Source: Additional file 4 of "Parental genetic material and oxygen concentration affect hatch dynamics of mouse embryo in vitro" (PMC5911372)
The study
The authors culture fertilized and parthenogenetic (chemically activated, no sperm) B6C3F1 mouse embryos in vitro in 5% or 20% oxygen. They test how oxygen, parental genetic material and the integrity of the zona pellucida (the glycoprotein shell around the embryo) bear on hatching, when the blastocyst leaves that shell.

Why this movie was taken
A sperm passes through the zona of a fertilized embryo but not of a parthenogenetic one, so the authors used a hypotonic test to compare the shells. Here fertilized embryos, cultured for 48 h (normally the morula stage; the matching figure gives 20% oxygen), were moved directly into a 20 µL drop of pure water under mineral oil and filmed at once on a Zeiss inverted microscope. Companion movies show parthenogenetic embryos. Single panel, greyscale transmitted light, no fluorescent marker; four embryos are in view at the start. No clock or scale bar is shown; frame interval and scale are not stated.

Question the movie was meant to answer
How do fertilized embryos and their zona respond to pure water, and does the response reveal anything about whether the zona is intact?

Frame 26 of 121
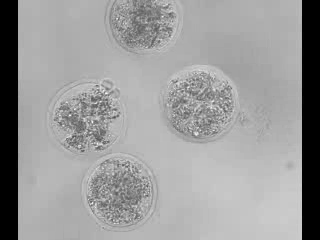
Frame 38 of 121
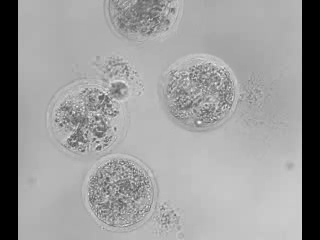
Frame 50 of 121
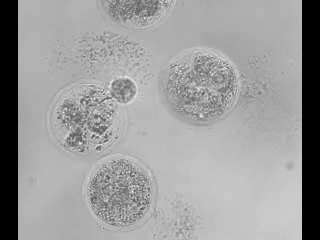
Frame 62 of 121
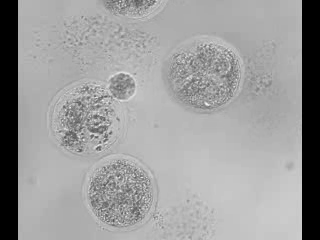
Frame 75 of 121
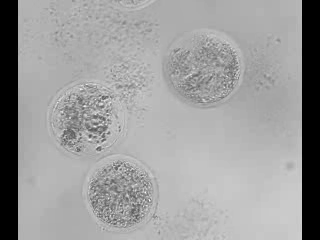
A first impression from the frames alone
A membrane-bound granular sac forms just after a burst and survives for about thirty frames in pure water. Frames show dense cytoplasm escaping at frame 36 and a sharply bounded, granule-filled sphere at the same exit by frame 38. It grows until about frame 50, then changes little, and has become a loose cloud by frame 69. Established knowledge: large plasma membrane wounds can be patched by internal membrane, but this normally needs calcium, which pure water lacks apart from what the cells release. Inference: the sac is either resealed membrane or a second, intact blastomere herniating through the hole the first one cleared. Its evenly dispersed granules contrast with the clumped cytoplasm inside, which favours a different source cell. The long size plateau before rupture also needs explaining, since a tight sac with trapped solute should keep swelling.

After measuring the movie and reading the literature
Swollen embryo cell bulges out, then bursts
In two films of mouse embryos in pure water, one embryo each pushed a granule-filled ball through a hole in its shell around the time of a burst; the ball kept swelling slowly and then popped, which fits a still-sealed cell squeezed out somewhat better than a torn cell healing itself.

The tests that would settle the cause (dyes for sealing, labels for cell of origin, altered calcium) were not done and cannot be done from these films. What follows separates what is seen from what is inferred.

Seen: a mouse embryo in pure water takes up water, and swollen cells press towards any hole in the shell. In the left embryo a plume leaves at frame 36, a sharp-edged granular sac is there at 38, and it is gone at 67. Because images repeat, this is about fourteen distinct images. The sac never stops growing: radius 8.8 px at frame 38, 12.2 at 45, 13.0 at 65, while a neighbouring embryo does not enlarge. It bursts at its largest measured size, so the reader's plateau puzzle largely disappears.

Count: a large sac forms in 2 of 6 embryos with outflow that could be followed, one in this movie and one among drilled parthenogenetic embryos; other exits show only small blebs and clouds. Intact-shell parthenogenetic embryos release nothing, 0 of 4. One sac arose in an embryo made without sperm, so fertilization is not required.

Inferred: the sac is more likely an unruptured cell, or part of one, squeezed through the hole (65%). The companion film is the stronger evidence. A bleb is followed by a necked lobe and then a bounded sphere while the outside cloud is still faint. Dark area inside the shell drops by about 600 px as the sphere appears, close to the sphere's own 640 px cross-section, while a neighbour stays constant. In the main film two clear blebs precede the burst and the sac arises nearest the lower one, with a strand to the interior.

Against this: at frame 36 a smear covers both bleb sites, so the lower bleb cannot be traced into the sac. The companion film shows only one bleb beforehand and one gap for both a cloud and a sac, so the cloud may come from the same cell. A texture measure gave no clean step. The main sac is small, about 29 µm by the figure's bar (estimate). Resealing of a torn cell therefore keeps 23%; lipid vesicles can reseal without proteins. The granule-texture argument is weak because grain changes within one sac.

The paper reports outflow through the breach and its still shows no sac. Nine searches found no description of it, but osmotic swelling and lysis are ordinary. The modest lesson: in these two embryos, material outside the shell was for a time a bounded body rather than loose cytoplasm.

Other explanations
(a) Resealed wound or pinched-off fragment of the burst cell, about 23%. For: it appears one distinct image after the plume at the same exit; small size in the main movie; one gap for both cloud and sac in MOESM6. Against: in MOESM6 the sphere is already bounded at 67 before the cloud is clear and is as large as the lost cell; micron-scale resealing needs calcium (abstract), though cells leak calcium and lipid vesicles reseal without protein.
(b) A clear bleb filled with granular cytoplasm of its own cell without rupture, about 10%; it differs little from partial herniation. For: the lower bleb's place darkens from 166 to 142 to 129 grey levels (frames 34, 36, 38). Against: the plume alone could darken it at 36.
(c) Membrane-less gel droplet, about 2%. Against: sharp rim, swelling, sudden loss.
(d) Codec, focus or splice artefact, below 1%: about 14 distinct images, and again in a second movie.

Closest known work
PMC5911372 (source, opened) is nearest: same movie and outflow through the breach. Left as new: the bounded sac, its slow growth to rupture, and its size match to one lost cell in MOESM6.
PMC4197780 (opened passages): lipid vesicles in hypotonic bath swell, rupture and reseal without protein. Same: osmotic swelling ending in rupture. Differs: synthetic, repeated cycles, no zona.
PMC8564066 (opened passages): hatching of mouse embryos through piezo-made zona holes. Same: embryo cells passing a hole. Differs: culture medium, no lysis.
PMC3413670, PMC9527316 (search abstracts only, not opened): membrane resealing depends on calcium.
Nine literature searches found no description of blastomeres herniating through a sperm-sized hole in pure water. That is a limited search of open papers, not proof of absence.

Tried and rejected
Granule texture as proof of a second cell: in MOESM6 the same sphere's grain goes from fine to coarse between frames 69 and 84, probably with focus, so the reader's texture argument is weak.
Following the lower bleb into the sac: fails at frame 36, where a single smear covers both bleb sites.
Zona radius of the left embryo as a scale control: unstable low score; the bottom embryo was used. Radial profiles for a zona scale gave no clear edge, so the micrometre size is only an estimate from Fig. 4b.
Local-texture area in MOESM6 did not give a clean step (3,260 before, 2,857 at 64, 3,238 at 69, 2,665-2,941 at 76-84); only the dark-area measure did. Its windows were centred by hand and it is a two-dimensional measure.
Automatic whole-field sphere search: finds the sacs but scores cells inside embryos nearly as high, so absence in MOESM5 rests on viewing.
First loose fit lost the sac at frames 46-47.

